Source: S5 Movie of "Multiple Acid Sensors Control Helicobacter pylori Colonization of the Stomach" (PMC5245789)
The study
The authors film live, swimming H. pylori as a fine glass micropipette releases a microscopic chemical gradient, and compare wild type with mutants lacking individual chemoreceptors (TlpA, TlpB, TlpC, TlpD) to test what each does in responses to pH and urea. They also study colonization of mouse stomachs.

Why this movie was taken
It tests one high-pH solution on two strains. Left panel: wild type (WT). Right panel: ΔtlpD, lacking the chemoreceptor TlpD. The pipette, entering each field from the left, contains 1 M phosphate buffer at pH 9.2; the culture medium is pH 6.7. Imaging is phase contrast at 37°C with a 32x objective; there is no fluorescent marker. The clock in each panel runs from -5.00 s to 26.32 s; time zero is when the needle is introduced. No scale bar is given. The heading printed above the panels is the authors' conclusion, not an observation.

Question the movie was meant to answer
How, if at all, do the number, position and swimming of bacteria change around the pipette in each strain, and do the strains differ?

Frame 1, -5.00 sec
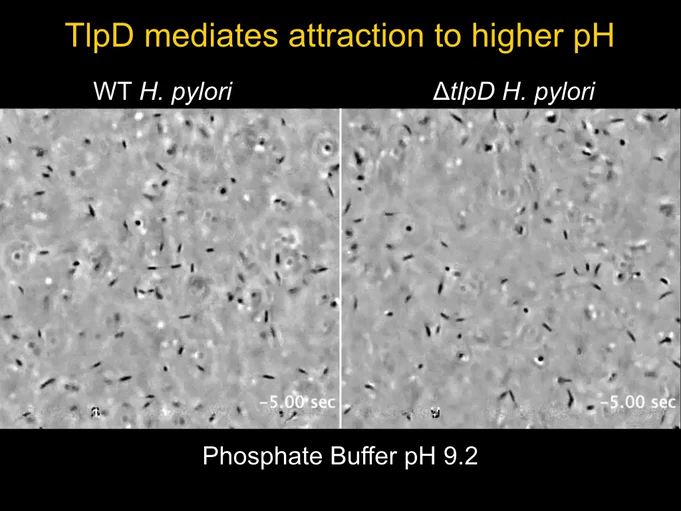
Helicobacter pylori is a short, helical rod driven by a tuft of sheathed flagella at one pole. From other work, its chemoreceptors control the kinase CheA, which phosphorylates CheY; CheY-P acts on the flagellar motors and makes the cell reverse. Attractants lower this signal, so cells moving up a gradient run longer before reversing, and a population gathers near the source. TlpA, TlpB and TlpC span the inner membrane, whereas TlpD is mostly cytoplasmic and probably senses internal conditions. In the stomach, such sensing helps the bacteria leave the acidic lumen for the near-neutral mucus by the epithelium. The pipette will impose a steep local rise in pH, along with concentrated phosphate, to test whether cells gather and whether they need TlpD to do so.

Five seconds before that, both strains are at baseline. Dark rods point in many directions and are scattered through each field at broadly similar density, with no focus of accumulation or cleared zone; blurred and ringed cells lie above or below the focal plane, so the population occupies a depth of fluid. Losing TlpD has not visibly altered cell shape or distribution. A single frame cannot show swimming speed or reversals, so motility must be judged from later frames.

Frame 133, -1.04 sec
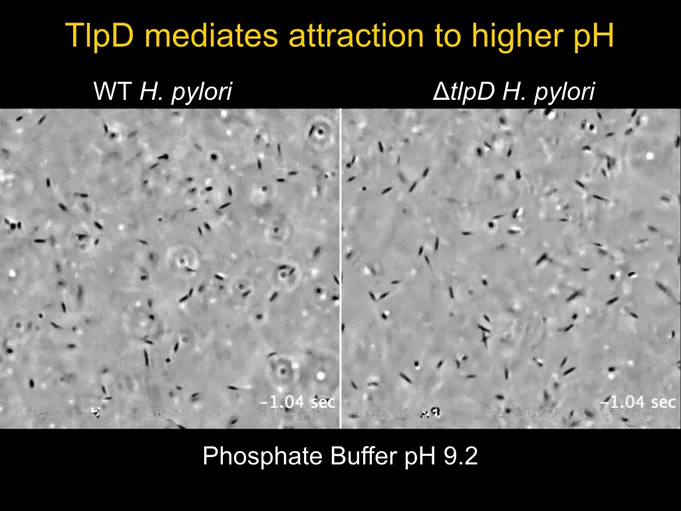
Both strains are swimming before any gradient exists, and their populations stay mixed. Nearly every in-focus rod has changed place and orientation within a fraction of a second, with no shared direction, while a ringed, out-of-focus body near the wild-type field's upper right corner shifts only slightly. That contrast argues for flagella-driven swimming rather than fluid flow. Rods also enter and leave focus, so the cells swim in three dimensions.

Neither strain builds a cluster or an empty zone; small local groupings form and disperse within about a second, as expected from chance encounters. With no gradient to bias their runs, swimming and reversing probably just spread the cells. ΔtlpD cells rearrange about as readily as wild type, so losing TlpD does not abolish motility. Any later failure to gather would therefore point to sensing rather than paralysis, although subtler differences in speed or reversal rate cannot be resolved at this spacing.

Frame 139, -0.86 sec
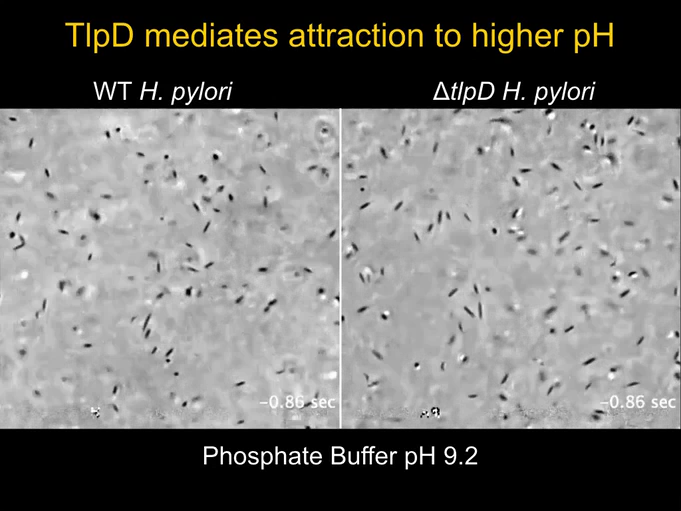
Single cells are now seen in the middle of runs: over 0.18 s many rods slide along their own long axis in nearly straight paths, advancing by similar steps. Neighbouring wild-type cells head different ways, one to the right while another moves up and left, so each is being driven by its own flagella. The faster ones cover about two body lengths in this interval. ΔtlpD cells make equally straight runs, which strengthens the view that their motors and CheA–CheY output can support smooth swimming without TlpD.

I could follow no clear reversal, but this window is probably too short to catch many, so reversal rates remain uncompared. A few dark, round cells hardly move; they may be rods seen end-on, or non-swimmers.

Neither population gathers or thins, as expected before the needle arrives. The sudden loss of halos around out-of-focus wild-type cells reflects image smoothing, not departing bacteria.

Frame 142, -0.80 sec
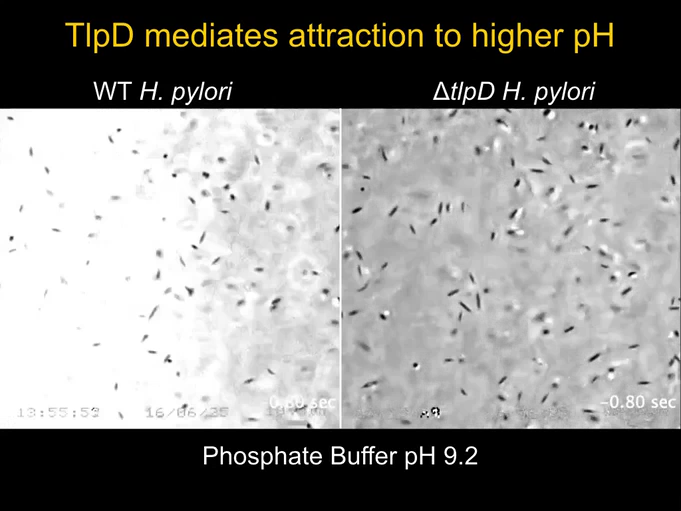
Neither strain has responded to the pipette yet: cells in both fields simply continue the runs they were making 0.06 s earlier. In the wild type, the side the pipette will enter suddenly looks emptier, but this is a glare, probably from the approaching needle upsetting the phase-contrast light. It hides faint, out-of-focus cells, while many dark rods there can still be matched to their earlier positions.

Those wild-type rods have shifted by up to about one body length, mostly along their own axes and in differing directions: one moves rightward, another toward the bottom of the field. They therefore show neither a shared flight from the needle nor bulk flow. ΔtlpD cells, without the glare, also keep gliding in mixed directions.

A population shift this fast would be implausible anyway, because buffer must spread and CheA–CheY signalling must alter many runs and reversals before cells redistribute. Wild-type counts near the pipette are unreliable while the glare lasts.

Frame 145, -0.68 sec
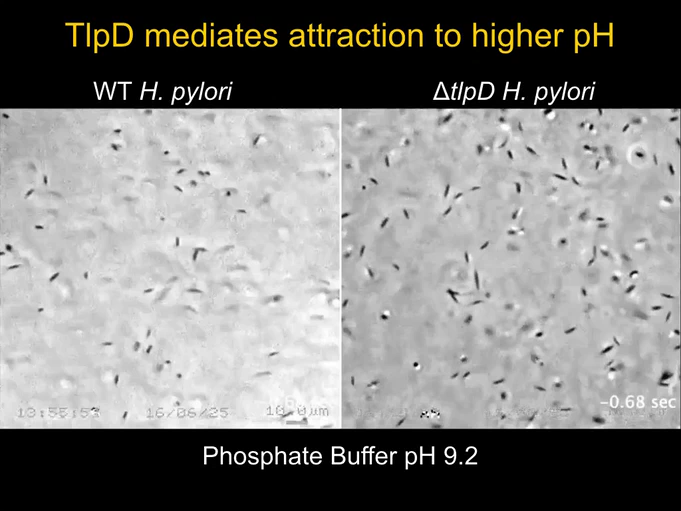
Wild-type cells are still swimming as an unbiased, mixed population. The apparent emptiness near the pipette's entry side was not a response: glare briefly swamps the whole field, and when it lifts, sharp rods are present on that side again, pointing in different directions. Real dispersal would not reverse within about a tenth of a second.

Two small dark wild-type bodies near the middle keep almost the same place while rods around them rearrange, so there is no sign that flow from the approaching needle is sweeping the focal plane. The many faint, streaked cells in the background are probably image recovery or cells above or below focus, so wild-type density still cannot be counted reliably.

ΔtlpD cells swim without interruption: three neighbouring parallel rods move upward and fan apart, each on its own run, while a few round bodies stay put. Both strains therefore approach time zero motile and ungathered, with no visible sign yet of a sensory bias.

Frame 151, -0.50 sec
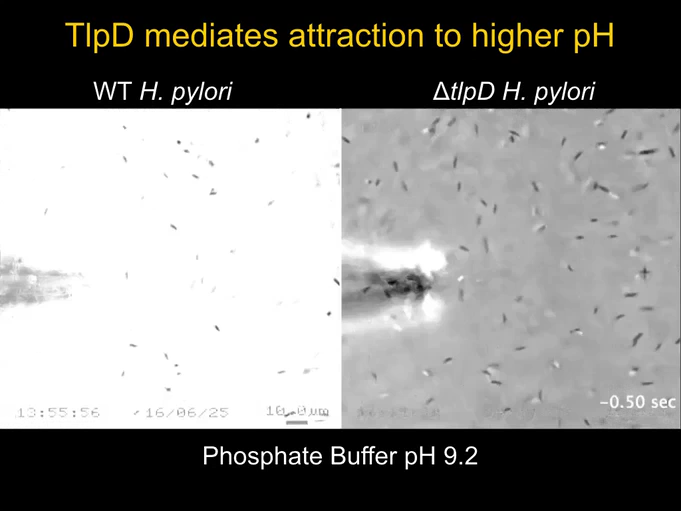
Both populations now have the pipette beside them, so their exposure to alkaline phosphate may already have begun, although neither shows a gathering response. Until -0.56 s, rods of both strains keep swimming in mixed directions. Then the needle appears abruptly, within 0.06 s. In the wild type, several rods and small round cells below the tip can still be followed across that step, each moving about as far as before, so the cells were swimming on as the needle came down. The recorder digits that show through the glare jump by seconds, but the cells do not, so those digits cannot be used to time the response.

ΔtlpD cells are harder to pair. Many rods fit if the whole field is displaced by about one body length, as the arriving needle might do by jolting the fluid or chamber, but the stationary ringed cell can no longer be recognised, so a short break in this panel cannot be excluded. The rearrangement should not be read as a burst of swimming.

Wild-type rods are sparse around the tip, but renewed glare hides faint cells, so this is not evidence of repulsion. ΔtlpD rods remain scattered and variously oriented ahead of the tip; the dark specks on the shaft could be cells or glass texture, not a cluster. Both strains probably still await enough gradient-biased runs to redistribute.

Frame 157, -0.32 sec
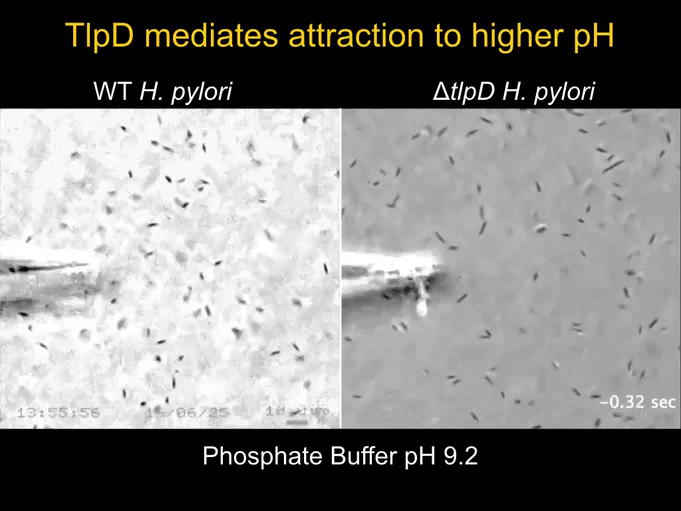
Neither strain has begun to gather, and the wild-type cells still swim as if they sense no gradient. As the glare lifts, rods reappear all around the wild-type tip, confirming that they had been hidden rather than driven away. Individual wild-type cells can now be followed, each advancing up to about one body length per 0.06 s. One rod beside the tip swims away from it up and to the right, two below it also head away, and others farther out move back toward the needle's side. These opposing paths argue against both bulk outflow and early attraction.

ΔtlpD cells also remain scattered in mixed orientations, including ahead of their tip. The bright bead under that shaft and the shifting dark patch on it change with the needle's position and focus, so they are probably not bacteria.

With both needles still settling, the local pH field is probably not yet steady, and too few runs have passed for biased reversals to redistribute either population.

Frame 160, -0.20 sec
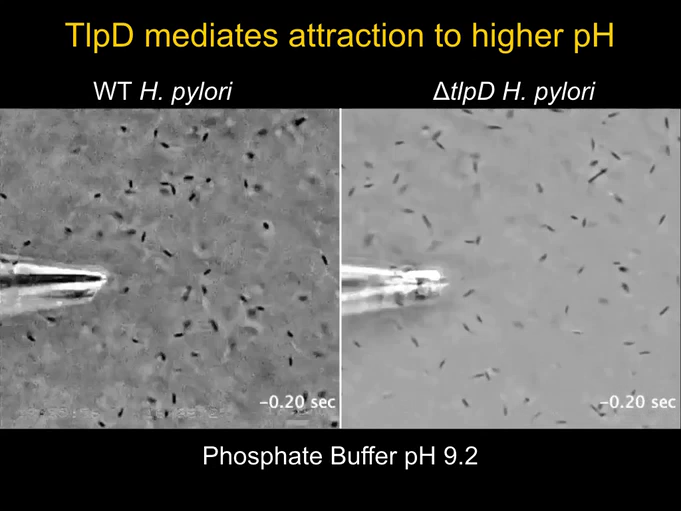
Neither strain has yet turned the gradient into a population bias: the wild-type cells simply continue the runs they had already begun. The rod just beyond the wild-type tip keeps swimming away, up and to the right, and another below it also heads right. Meanwhile two rods above and beyond the tip swim obliquely down and back toward it. Each holds a nearly straight course for 0.12 s without a clear reversal, so CheY-P has probably not triggered a motor switch in these cells. A few dark bodies stay in place between them, which again argues against outflow from the pipette carrying the bacteria.

ΔtlpD cells behave similarly. An unusually long rod, perhaps a cell near division, slides along its axis toward the needle's side, while a rod near the tip edges away.

With the glare gone, wild-type cells are visible close to the tip but not clustered there. This gives a usable starting point for judging later accumulation, though alkaline buffer may already be leaking out.

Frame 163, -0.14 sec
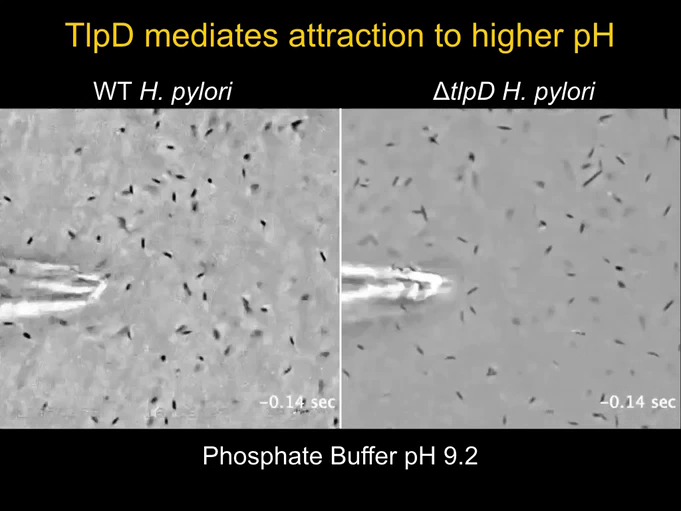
Both strains are still finishing runs begun before any gradient could bias them, and neither has begun to gather. The wild-type rod just beyond the tip edges away, up and to the right, by less than a body length, while one farther out continues obliquely down and back toward the needle. A rod above the tip swims downward and its neighbour barely moves. These mixed, mostly straight steps suggest that CheA–CheY signalling has not yet changed run lengths visibly, though 0.06 s is too short to measure reversal rates.

A dark body and a fainter streak now lie against the upper edge of the wild-type tip. They could be cells uncovered or brought into focus as the needle shifts, or features of the glass, so they are not evidence of attraction.

ΔtlpD cells remain scattered: two rods below their tip move upward, another farther back swims away, and the long rod keeps sliding along its axis. So far, the strains' responses cannot be distinguished.

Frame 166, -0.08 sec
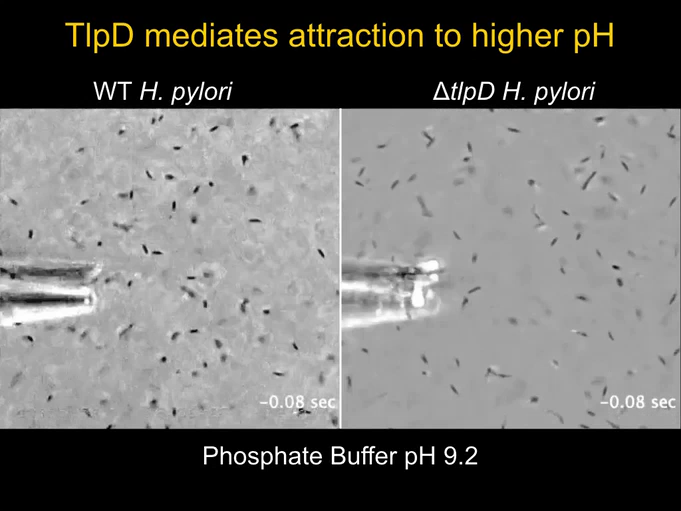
Both strains are still swimming without a shared bias as the needles settle into place, so any alkaline gradient has not yet redistributed them. In the wild type, a rod up and to the right of the tip continues back toward the needle's side while a neighbour moves downward. The dark body nearest the opening barely moves. If buffer were jetting out strongly, that cell should be carried off, so transport near the tip is probably still mostly diffusive.

ΔtlpD cells show the same independence: two nearly parallel rods above the needle slide along their axes in opposite directions, one down and left and the other up and right. Such opposed runs need flagella rather than flow. Rods near the tip also shift by only about a body length, without converging.

Both shafts change appearance sharply as their focus or position shifts, and the dark specks on the ΔtlpD shaft change with it. They remain unreliable as cells, so neither strain can be said to be gathering.

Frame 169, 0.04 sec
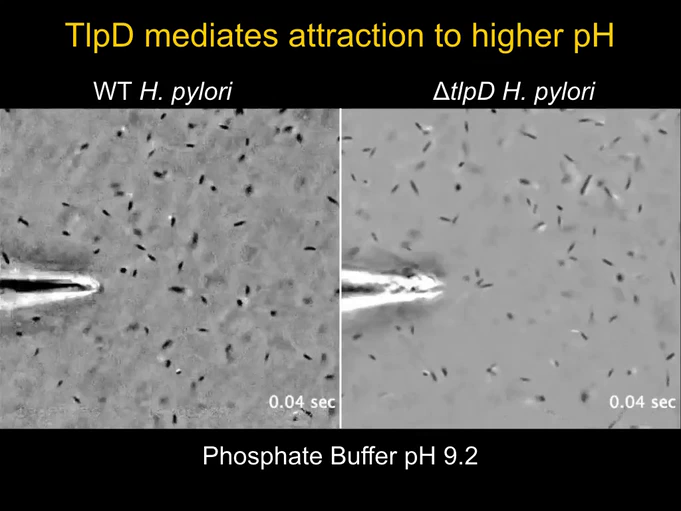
Time zero finds both strains still swimming on unbiased runs, with no gathering. Each needle tip has now sharpened into a narrow taper, so the source probably lies nearly level with the in-focus cells, but the gradient they sense must still be young.

Two small dark wild-type bodies just beyond the opening barely shift over the last 0.06 s. This again suggests that buffer is spreading by diffusion or slow leakage rather than as a strong jet. Around them, two rods above and beyond the tip swim steadily downward while one farther out swims up and right, and another above the shaft moves up and left, away from the needle.

ΔtlpD cells briefly form a group of three ahead of their tip, as one rod descends while another slides outward. Because these paths cross rather than converge, a chance encounter explains the group better than attraction. Both strains thus start the test similarly scattered and motile; any later divergence should reflect altered run–reversal control rather than this starting arrangement.

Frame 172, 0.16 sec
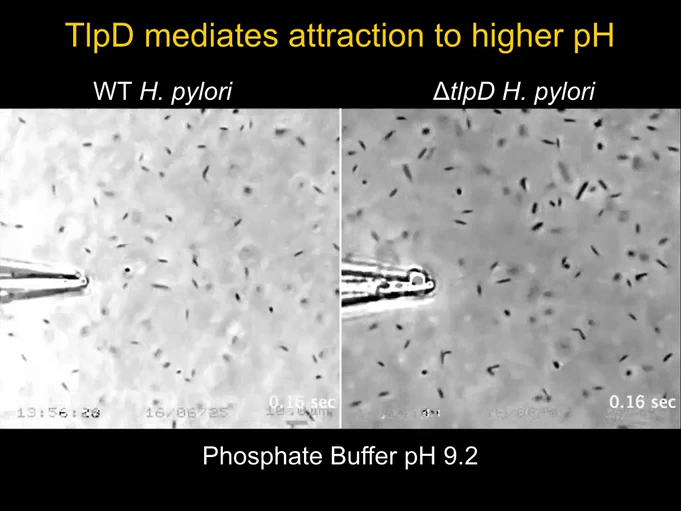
Neither strain has gathered yet, and cells near both tips are still swimming in unrelated directions, as expected if the gradient has had little time to bias their reversals. Just beyond the wild-type opening, one compact dark body nearly holds its place while the neighbouring small rod slips past it, down and slightly back toward the needle. My earlier pairing of these two as nearly still was therefore wrong for the second: it is probably swimming slowly or at an angle to the focal plane. A long wild-type rod ahead of the tip also advances toward the needle along its own axis, but another above it heads away, so one approaching cell is not evidence of attraction.

The ΔtlpD trio breaks up, with one rod moving outward and another downward, which supports a chance encounter. More ΔtlpD cells look dark because image contrast recovers, while wild-type glare hides faint ones; neither reflects recruitment or loss.

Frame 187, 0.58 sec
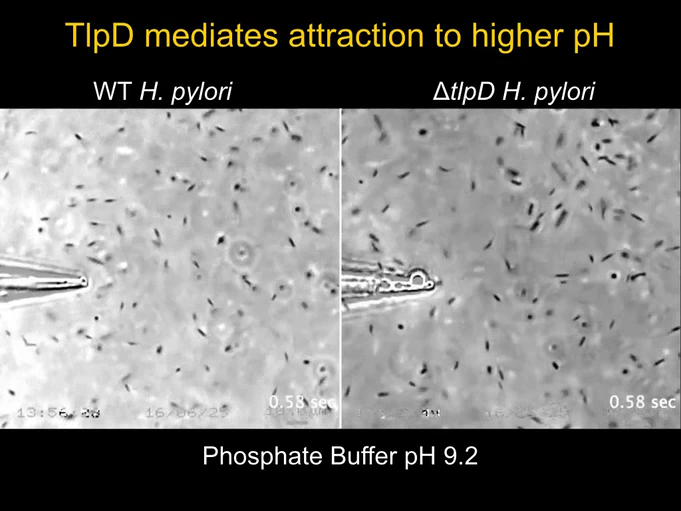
Some wild-type cells are now making sustained runs that bring them close to the source, but this is not yet a population response. The long rod ahead of the opening keeps approaching for the whole 0.42 s, covering several body lengths without a visible reversal, and is now passing just above the tip. Rising pH may be holding down CheY-P and postponing reversals, but an ordinary unbiased run would look the same.

The compact body near the opening appears to lengthen into a rod and can no longer be found there. It was probably a cell seen end-on, so its earlier stillness is weaker evidence against a jet than I suggested, although the approaching rod still argues against strong outflow.

More wild-type rods are visible above the tip, but fading glare also uncovers cells, so recruitment remains uncertain. ΔtlpD cells stay motile and scattered, with few immediately ahead of their tip; their loose upper-right grouping is far from the source. A strain difference is not yet established.

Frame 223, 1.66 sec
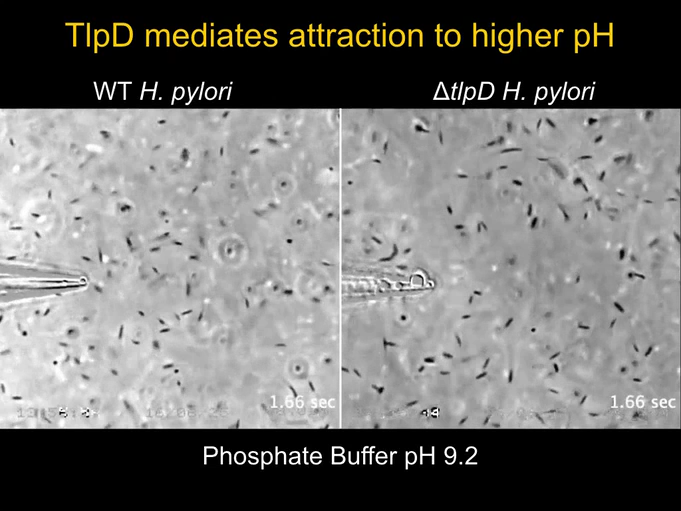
Wild-type cells are exploring the alkaline zone but not yet staying in it. Over this second, rods pass above and beyond the tip, leave the space just ahead of it nearly empty for a moment, then occupy it again, so the few now beside the opening are no more than a possible start of gathering. With the glare mostly gone, this change is less likely to be uncovered cells, but chance traffic could still produce it.

ΔtlpD cells remain motile, and the fluid just ahead of their tip stays sparsely occupied while rods swim above and below it. This is not yet a sign of avoidance: the same part of the field already held only about two-thirds of the cell density found on the far side before the needle arrived, so uneven starting density is the simpler explanation. A strong jet is unlikely, because a round, nearly immobile body below that needle shifts only slightly.

The ringed wild-type body likewise barely drifts, and toward its needle rather than away. Biased reversals probably need several more seconds to separate the strains.

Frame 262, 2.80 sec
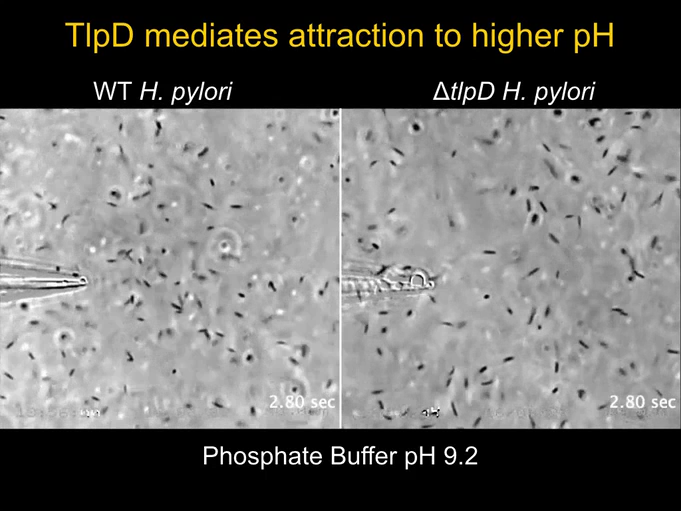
Wild-type cells are probably beginning to gather in the alkaline zone. Over this second, the loose band of rods several body lengths beyond the opening becomes more crowded, mostly in the second half, and stays occupied as individuals change places instead of emptying again as before. The rods still point in mixed directions, and the ringed body again edges slightly toward the needle, so outflow is not piling them up. More likely, cells swimming up the gradient postpone reversals while those leaving reverse sooner, which would retain them, though I cannot follow single reversals here. Cells entering the focal plane could also add to the count.

The fluid right at the wild-type opening stays nearly empty. PH or phosphate may be too high there, but the gap could also be chance.

ΔtlpD cells remain motile without a comparable build-up. A few rods now cross the sparse fluid ahead of their tip, which weakens the case for active avoidance. The strains may be starting to diverge, but this needs to persist.

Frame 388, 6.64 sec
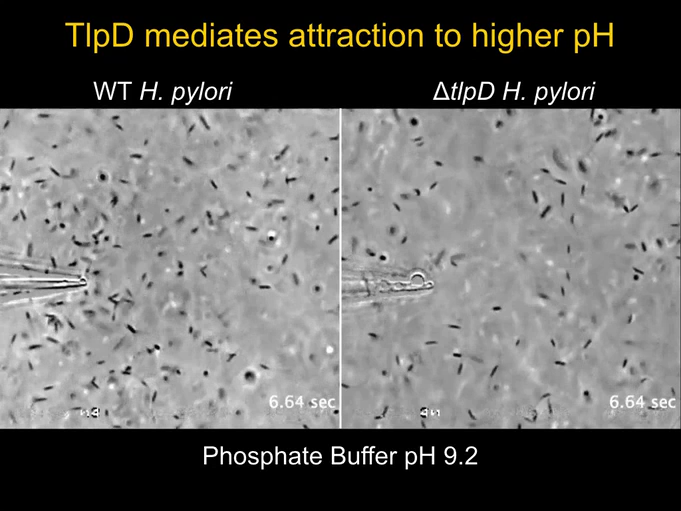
Wild-type cells are now accumulating around the source, not just in the band beyond it. The opening stays nearly bare until about 3.4 s; rods then reach it, crowd there between about 4.0 and 4.5 s, and keep occupying its surroundings as individuals change. By the end the fluid roughly 15–30 µm from the opening holds about two and a half times its starting density, and rods are crowded above and below the shaft as well as ahead. My suggestion that the zone by the opening was too alkaline or too rich in phosphate now looks unlikely. Gathering behind the tip fits alkaline buffer diffusing in all directions. A dark ringed cell above the tip drifts only a few body lengths in nearly four seconds, so flow is not sweeping the rods in. They still point every way, so biased run lengths probably retain them.

ΔtlpD rods remain motile but sparse near their tip, passing through without staying, at about the same low density as before the needle. Fewer are in focus by the end, but their number fluctuates, and nothing here shows active avoidance. The strains now diverge, consistent with TlpD promoting retention, though pH and phosphate effects cannot be separated here.

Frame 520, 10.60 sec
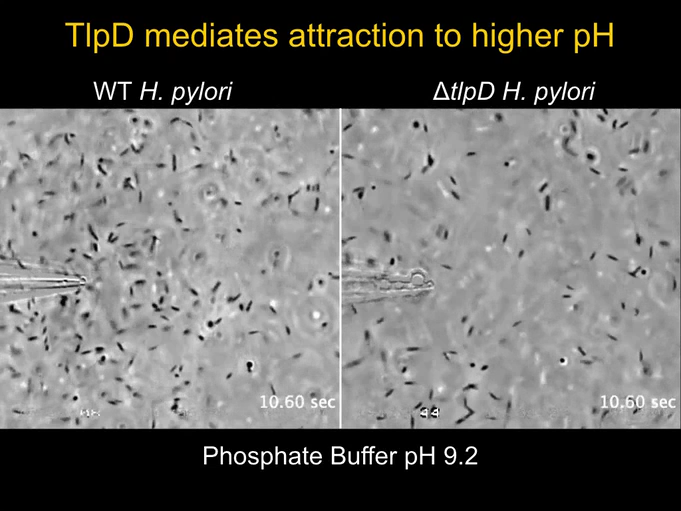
Wild-type cells now hold a broad crowd around the source, probably by balancing arrivals and departures rather than by sticking to anything. A dense knot of rods forms beneath the shaft soon after the last frame and has loosened about a second later. Others then crowd ahead of and above the tip, and by the end many lie ahead and below, while the far lower part of the field is sparser. Such turnover fits lowered CheY-P lengthening runs up the gradient, with cells reversing back after overshooting, although individual reversals are not resolved. The dark ringed body below and beyond the tip hardly drifts in four seconds, again arguing against flow. The small gap at the opening comes and goes, so it is not evidence of repulsion.

ΔtlpD cells still swim but mostly occupy the periphery, with only occasional rods near the tip. That persistence strengthens the strain difference, because wild-type cells have filled the same region. It says little about avoidance through other receptors, since this part of the ΔtlpD field was almost as thin before the needle came. The ΔtlpD needle also briefly fades from focus, so nearby cells may be undercounted then.

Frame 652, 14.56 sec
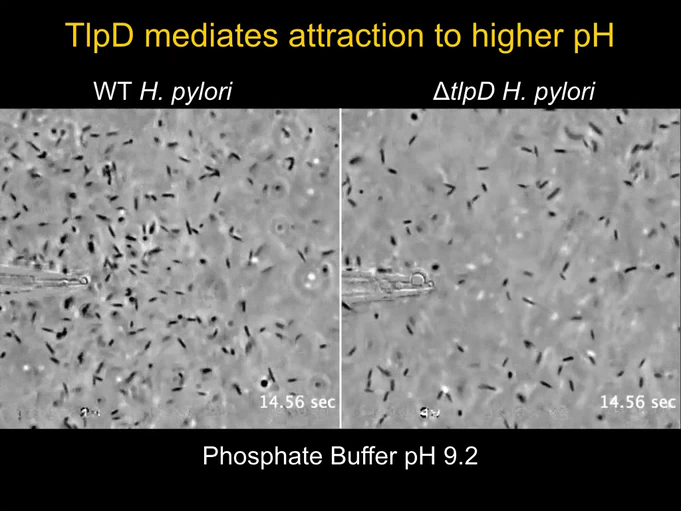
Wild-type cells are sustaining the crowd and probably still adding to it, keeping it dynamic rather than packing onto the glass. The densest part moves from below the shaft to ahead of and below the opening, and by the end lies just beyond and above it, while the fluid farthest from the needle stays sparser. Rods also spread more widely above and below, perhaps because the alkaline zone is expanding, although cells entering focus could contribute. Their mixed orientations again fit biased run lengths, with cells overshooting and returning. The dark ringed body drifts only a few body lengths away, so weak flow cannot explain a crowd toward the source.

ΔtlpD cells remain motile and dispersed. Several cross the fluid ahead of their tip without building a lasting group, which weakens the idea of strong avoidance through other receptors. Their needle is back in focus, so undercounting is a less likely explanation for the strain difference. Loss of retention without TlpD now fits best.

